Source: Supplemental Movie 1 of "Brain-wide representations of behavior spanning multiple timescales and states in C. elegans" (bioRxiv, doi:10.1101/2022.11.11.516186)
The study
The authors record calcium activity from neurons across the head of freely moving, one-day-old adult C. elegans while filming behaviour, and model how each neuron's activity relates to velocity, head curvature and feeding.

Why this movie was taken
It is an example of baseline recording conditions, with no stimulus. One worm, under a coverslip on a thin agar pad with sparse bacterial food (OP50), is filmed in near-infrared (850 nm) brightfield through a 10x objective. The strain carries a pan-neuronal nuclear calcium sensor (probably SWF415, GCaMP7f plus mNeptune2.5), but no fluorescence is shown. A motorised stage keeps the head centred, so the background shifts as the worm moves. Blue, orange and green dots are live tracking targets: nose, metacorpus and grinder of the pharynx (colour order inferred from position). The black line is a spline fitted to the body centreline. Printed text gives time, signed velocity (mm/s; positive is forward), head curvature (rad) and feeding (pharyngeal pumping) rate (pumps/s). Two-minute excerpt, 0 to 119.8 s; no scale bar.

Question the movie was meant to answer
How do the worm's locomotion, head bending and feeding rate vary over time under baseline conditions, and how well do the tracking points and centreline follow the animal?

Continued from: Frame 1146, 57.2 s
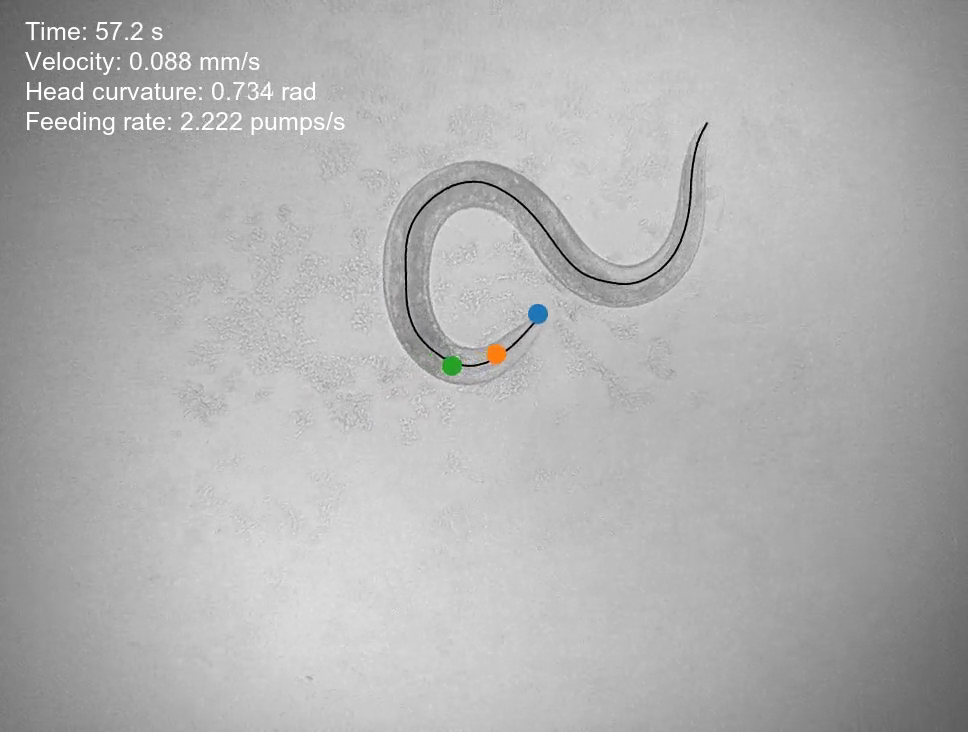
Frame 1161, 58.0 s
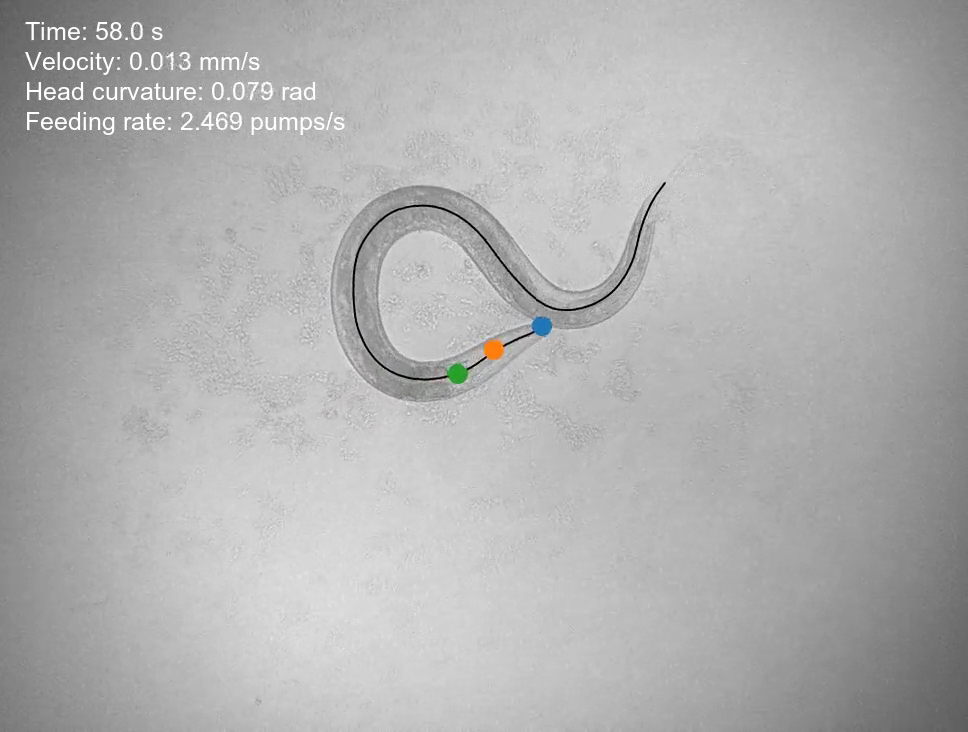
The worm crawls on through its turn until its head closes the loop against its own body, and then it stalls. Relative to the bacteria, the grinder advances mainly before 57.6 s, carrying the deep bend behind the pharynx. The nose swings outward fastest between 57.4 and 57.6 s, as curvature falls from 0.557 to 0.097 rad. A gap still remains then, so the head straightened before contact, probably because head muscles relaxed or switched sides for the next half-wave.

By 57.8 s the nose meets the body behind its middle, although the tracking dot hides the exact contact. Velocity drops from 0.096 to 0.013 mm/s by 58.0 s, while the posture barely changes. The body may simply block the nose, or touch may be sensed: in other work, nose-touch neurons such as ASH and FLP promote reversal through AVA. No backing is visible yet, and this worm has also stalled without contact.

Pumping varies only by one or two pumps per estimated window, so feeding continues.

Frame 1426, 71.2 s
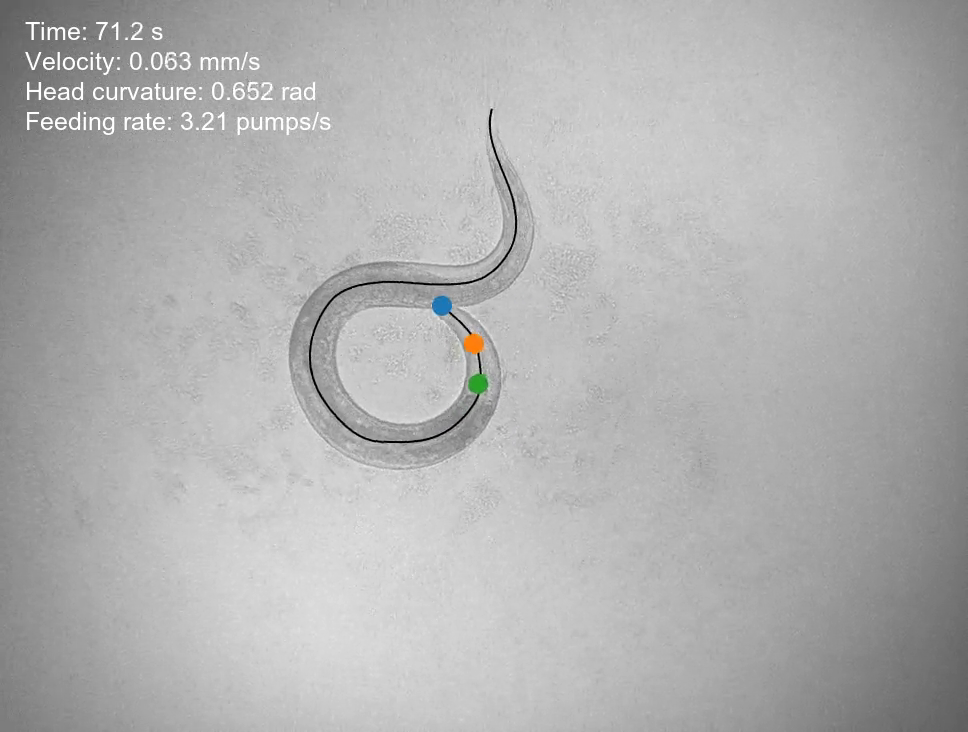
The worm stays pressed against its own body for about 3 s, then escapes, advances, reverses and coils again. Velocity is zero from 58.4 to 58.8 s, and the head bends inward again (0.53 to 0.75 rad), sweeping the nose along the trunk toward the inside of the loop. The grinder slips back only slightly and has crept forward again by 60.2 s, so nose contact did not trigger a reversal. In other work, worms are less likely to reverse to touch while turning (PMC10617738), which could explain this. Between 61.0 and 61.4 s the head flips outward (0.66 to -0.71 rad), freeing the nose as crawling resumes at 0.144 mm/s. By 62.4 s it has passed its own posterior body, where the tail spline is unreliable. The worm then crawls forward, passing bends tailward, and slows to 0.025 mm/s by 66.8 s.

It reverses from 67.4 to 70.4 s (peak -0.154 mm/s). By 71.2 s the broad mid-body bend has moved toward the head and the head has joined it, closing a loop as forward motion resumes. This coil is on the same side as the last one, as ventrally biased turning through RIV and SMDV would predict, though ventral is only tentatively placed.

Pumping rises about four pumps per estimated window, to 3.457 pumps/s, and stays near 3.21 during reversal and turn, so direction again does not set feeding.

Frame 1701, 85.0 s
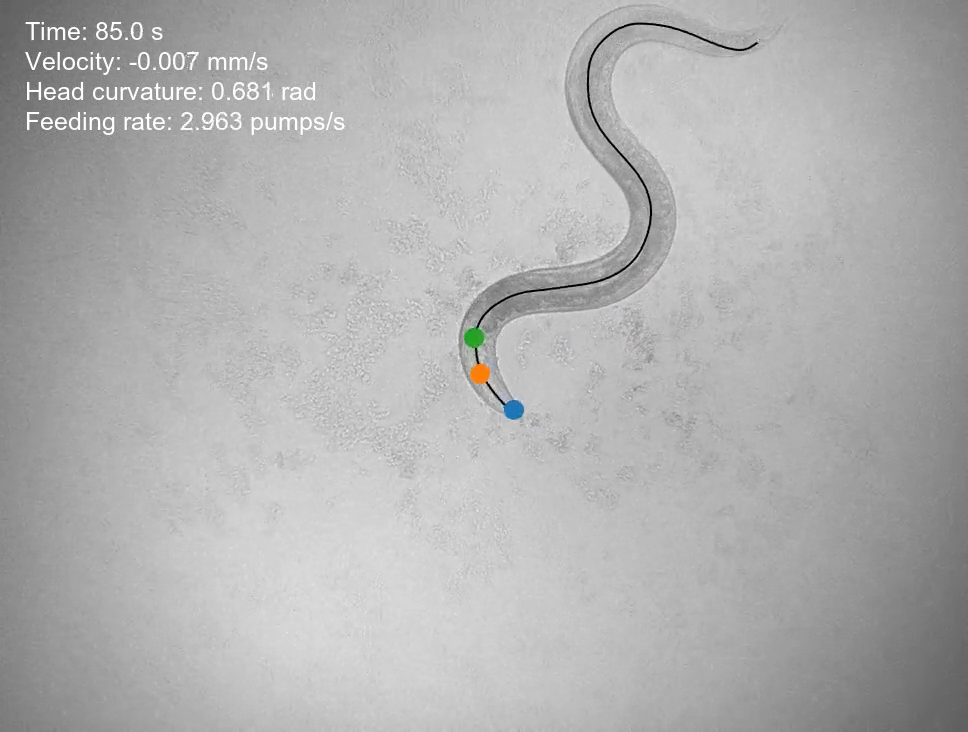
The worm crawls out of its coil, then backs through the same bends, undoing the turn. It first stalls with its nose against the trunk (0.006 mm/s at 71.8 s), then flips its head outward between 72.2 and 72.4 s (0.38 to -0.66 rad) and surges forward, much as it left its earlier self-contact. By 73.6 s the head (-1.11 rad) is past its posterior body. The loop passes tailward as the worm advances, fitting a forward wave. It slows, and from 77.6 s it reverses, at up to -0.14 mm/s, with its nose clear of its body, so self-contact at the nose did not trigger this switch. AVA drive replacing AVB is probable but unseen.

The reversal lasts about 7 s and covers roughly half a body length. As the worm backs, the loop returns headward, bringing the nose against or very near the trunk from 79.8 s, then opens. The trunk at 80.4 s is posed much as at 71.2 s, yet head curvature is 0.15 instead of 0.652 rad, supporting partly independent head control. By 85.0 s the bend has reached the pharynx and backing has nearly stopped (-0.007 mm/s).

Pumping stays near 3 pumps/s through both directions. The spline departs from the grinder where body parts meet at 73.6 s and misses the tail tip at 85.0 s.

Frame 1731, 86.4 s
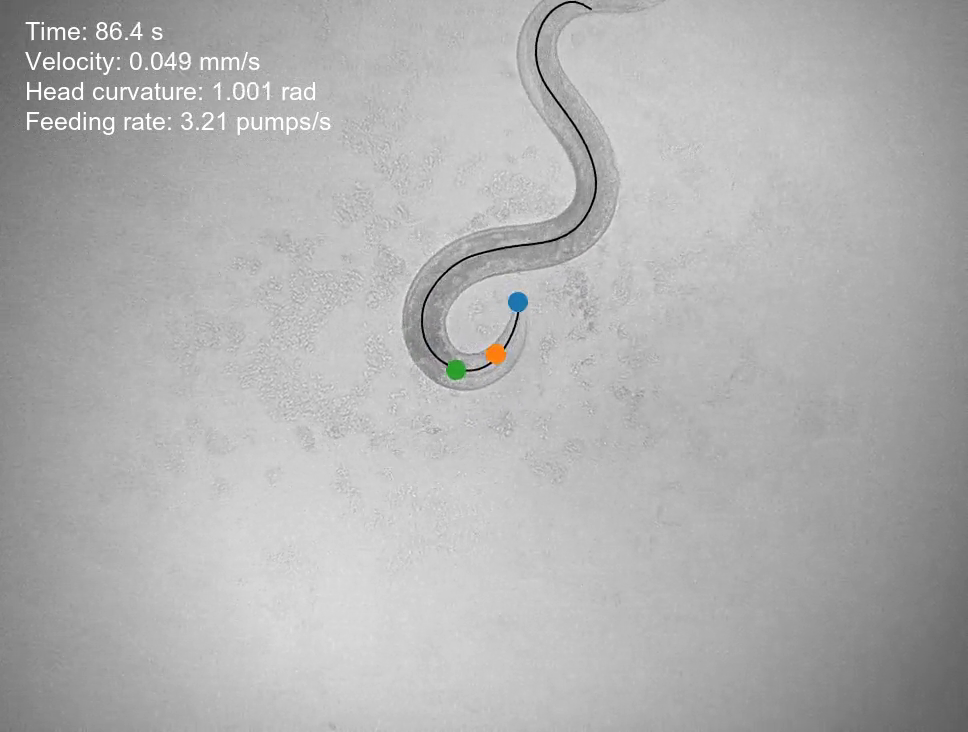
The worm ends its reversal by tightening the head bend it already has, then crawls forward into it. It stalls at 85.2 s (0.0 mm/s). By 85.6 s the nose has swept inward and curvature has climbed from 0.794 to 1.163 rad, while the grinder has barely moved, so head muscles on the concave side probably drive this first step.

Forward crawling follows, peaking at 0.092 mm/s at 86.0 s. The bend holds its place against the bacteria while the pharynx slides through it, bringing the grinder to about where the nose was at 85.0 s. Curvature then eases from 1.297 to 1.001 rad as the bend spreads behind the head, not because the worm has abandoned the turn. The nose points back toward the trunk without touching it.

This hook lies on the same side as those at 51.2, 56.6 and 71.2 s, also after reversals, so a repeated bias through RIV and SMDV is plausible. The faint notch that may be the vulva lies on this side too, so the hooks are tentatively ventral; however, the reversals ending near 26 and 39 s were followed by bends the other way. Pumping varies by only about one pump per estimated window.

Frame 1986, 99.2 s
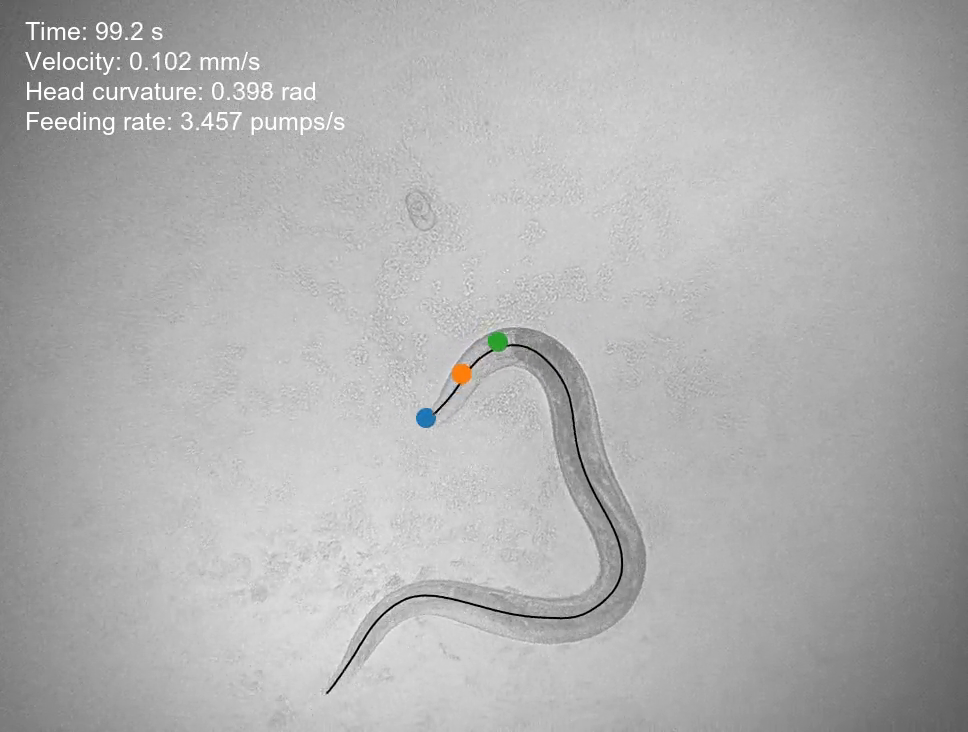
The worm stops circling and makes its longest advance so far, most of a body length. Its head flips outward at 87.0 to 87.2 s (0.58 to -0.23 rad) as velocity peaks at 0.182 mm/s, perhaps inflated by the head swing, and the old hook passes along the trunk toward the tail. Until about 91 s the worm is not exploring: its grinder runs along the track it laid on its outward crawl at about 73 to 78 s. After a near-stall at 90.6 s (0.01 mm/s), it bends sharply to its favoured side and leaves that track. That bend lies just behind the grinder at 92.8 s and at mid-body by 95.0 s, yet keeps its place against the bacteria, the signature of a head-to-tail wave; AVB and B-type drive is probable.

A brief reversal follows (96.0 to 97.4 s, peaking at -0.149 mm/s): the grinder retreats and the bend behind it returns into the head. The head then swings from -0.54 to 1.076 rad as the worm re-advances, again to the same side as its recent post-reversal hooks. However, the 92.8 s bend shows that this side bias is not confined to post-reversal turns, so RIV and SMDV remain only candidates.

Pumping stays at 3.0 to 3.5 pumps/s, so feeding continues during travel, stall and reversal.

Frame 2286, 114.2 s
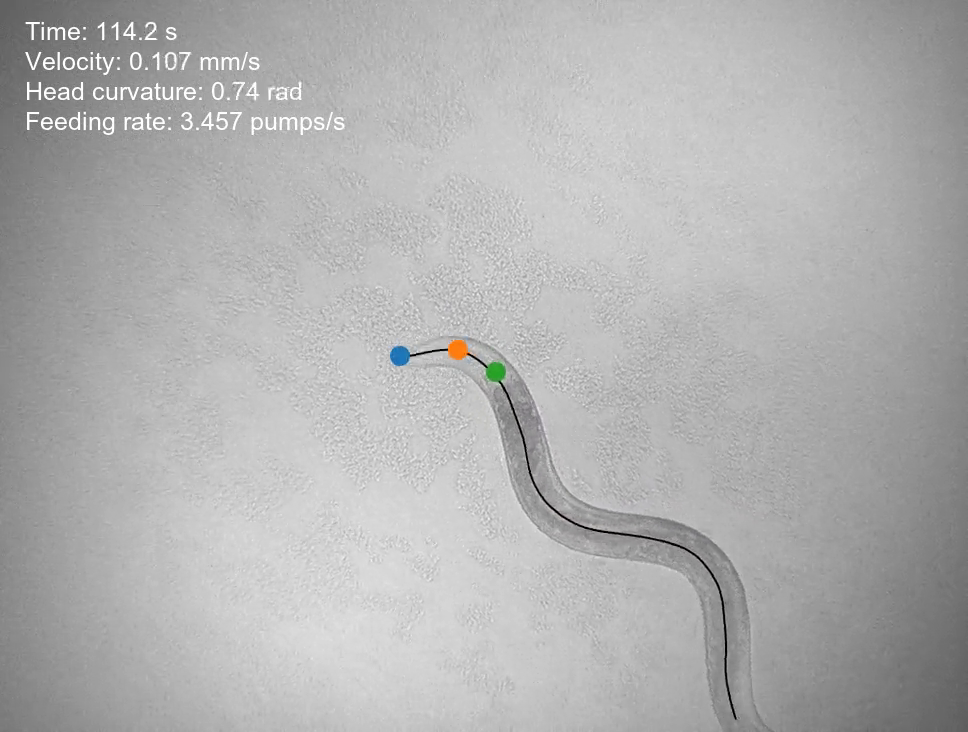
The worm settles into a sustained forward run, crawling about 1.3 mm with no reversal and ending about a body length farther on. It first crosses the place where its head had probed and withdrawn at about 42 to 48 s, and from about 104 s it reaches ground it has not visited in this excerpt. Neck bends alternate sides about every 2.4 s through 104.4 s, then pass tailward while staying nearly fixed against the bacteria. This rhythm, at about 0.1 mm/s, suggests lasting AVB and B-type drive with little AVA interruption, though none of these neurons is visible.

From about 105.4 to 109.8 s the alternation is delayed. The neck stays bent to one side as the trunk feeds into one broad bend. Meanwhile the nose flicks across and back (-0.87, 0.27, then -0.66 rad at 106.6, 107.8 and 108.6 s) without reversing the neck, so a brief head swing need not start a body wave. Velocity falls to 0.025 mm/s at 109.0 s without backing. Lengthening one half-cycle probably steers the worm, here away from its earlier favoured side. Alternation then resumes, with the head at 0.74 rad by 114.2 s.

The run contrasts with the earlier dwelling-like search, but is too short to establish roaming. Pumping stays between 3.2 and 3.7 pumps/s, so feeding stays high despite the slowing. The tail leaves the field at the end, cutting the spline short.

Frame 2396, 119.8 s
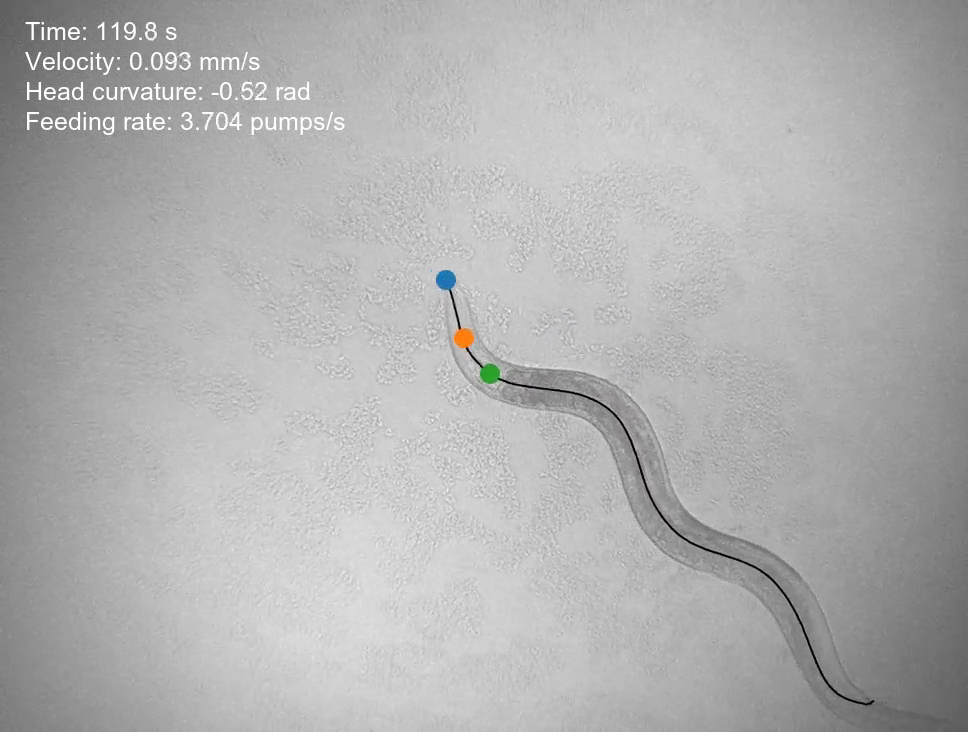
The worm sustains its forward run to the end, crawling roughly another half body length with no reversal (0.04 to 0.13 mm/s). Its head completes one bending cycle in about 3.6 s: curvature swings from 0.74 rad at 114.2 s to about -0.7, reaches 0.87 rad at 117.8 s, then returns to -0.52. At 118.8 s the nose has already flipped while the previous bend lies just behind the grinder, so the head leads and the trunk inherits each bend. This fits head motor neurons starting each half-cycle and B-type neurons relaying it tailward under AVB drive, all unseen here. A half-cycle now averages about 1.8 s, shorter than the 2.4 s early in the run, and the body bends are shallower, so the worm holds its pace with quicker, smaller waves.

Pumping holds at 3.2 to 3.7 pumps/s, matching its highest so far, through both head flips and speed changes. From other work, MC neurons support rapid pumping by rhythmically exciting a pharyngeal muscle that also has its own rhythm (PMC4791602), within pharyngeal circuitry largely separate from the locomotor system. The upward drift may reflect food or recovery from mounting, which one animal cannot resolve. Pharyngeal tracking holds; the spline's tail end is unreliable, especially at 118.0 s.

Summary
The worm crawls by passing alternating muscle bends along its body: head to tail when advancing, tail to head when backing. The pharynx, a separate muscular pump, feeds it. From other work, AVB and B-type neurons favour forward crawling, AVA and A-type neurons reversal, and SMD, RMD and RIV head bending; none is visible here.

For about 86 s the worm searched locally. It backed without a break from 15.6 to 26.0 s, then repeatedly advanced, reversed and stalled. It formed deep hooks (31.2, 40.6, 51.2, 56.6, 86.0 s) and twice pressed its nose against its own body (57.8 to 61.0 s and about 71 to 72 s), each time leaving by an outward head flip and not a reversal. It undid some turns by backing along its track (34 to 39 s, 78 to 85 s). From about 87 s it travelled, first along its own earlier track. After a brief reversal (96.0 to 97.4 s) it ran forward without reversing to the end, crawling nearly two body lengths and reaching unvisited ground from about 104 s. Pumping continued throughout, dipping early and reaching 3.704 pumps/s late.

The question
The movie answers the first part clearly for this one animal. Velocity changed sign repeatedly, from -0.159 (10.4 s) to 0.182 mm/s (87.2 s, during a head flip that may inflate it); eight reversals lasted from about 1 to 10 s. Head curvature swung between -1.33 (40.6 s) and 1.30 rad (85.8 s), sometimes crossing sides within a second (25.8 to 26.8 s). After the zero of the first 2 s, feeding ranged from 1.2 to 3.7 pumps/s, without following direction consistently; its deepest dip began before the reversal it overlapped.

Tracking is answered partly. Pharyngeal points and the trunk centreline follow the animal well by eye (25.8, 53.2 s), but the spline misses the tail (0.0, 85.0 s), wavers at self-contact (61.2, 73.6 s) and fails near field edges (118.0 s). No ground truth is shown, and other individuals remain untested.

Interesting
1. The last five reversals (ending near 50, 56, 70, 85 and 97 s) were all followed by a head turn to the same side, but those ending near 26 and 39 s by turns the other way. A faint notch just behind mid-body, possibly the vulva, lies on the favoured side, so these turns may be ventral. In other work, RIV and SMDV are more active in ventral turns (PMC11326294). Confidence in a true bias is low to moderate, because events are few and the notch is faint. Higher-resolution views of the vulva, imaging these neurons and silencing RIV would test it.

2. The worm backed out of some turns along its own track instead of completing them. I am confident of the retracing, but not of its purpose: it could cancel a reorientation or simply follow from random direction switching. Comparing the timing of switches with head bend and AVA/AVB activity across many worms would distinguish these.

3. Local search gave way to a run with shallower body bends (119.8 s versus 53.2 s), quicker waves near the end and the highest pumping. This may be a change of behavioural state, a response to food, or recovery from mounting. Confidence in a state change is low. Longer recordings on uniform food, with serotonin or PDF signalling mutants, would test it.

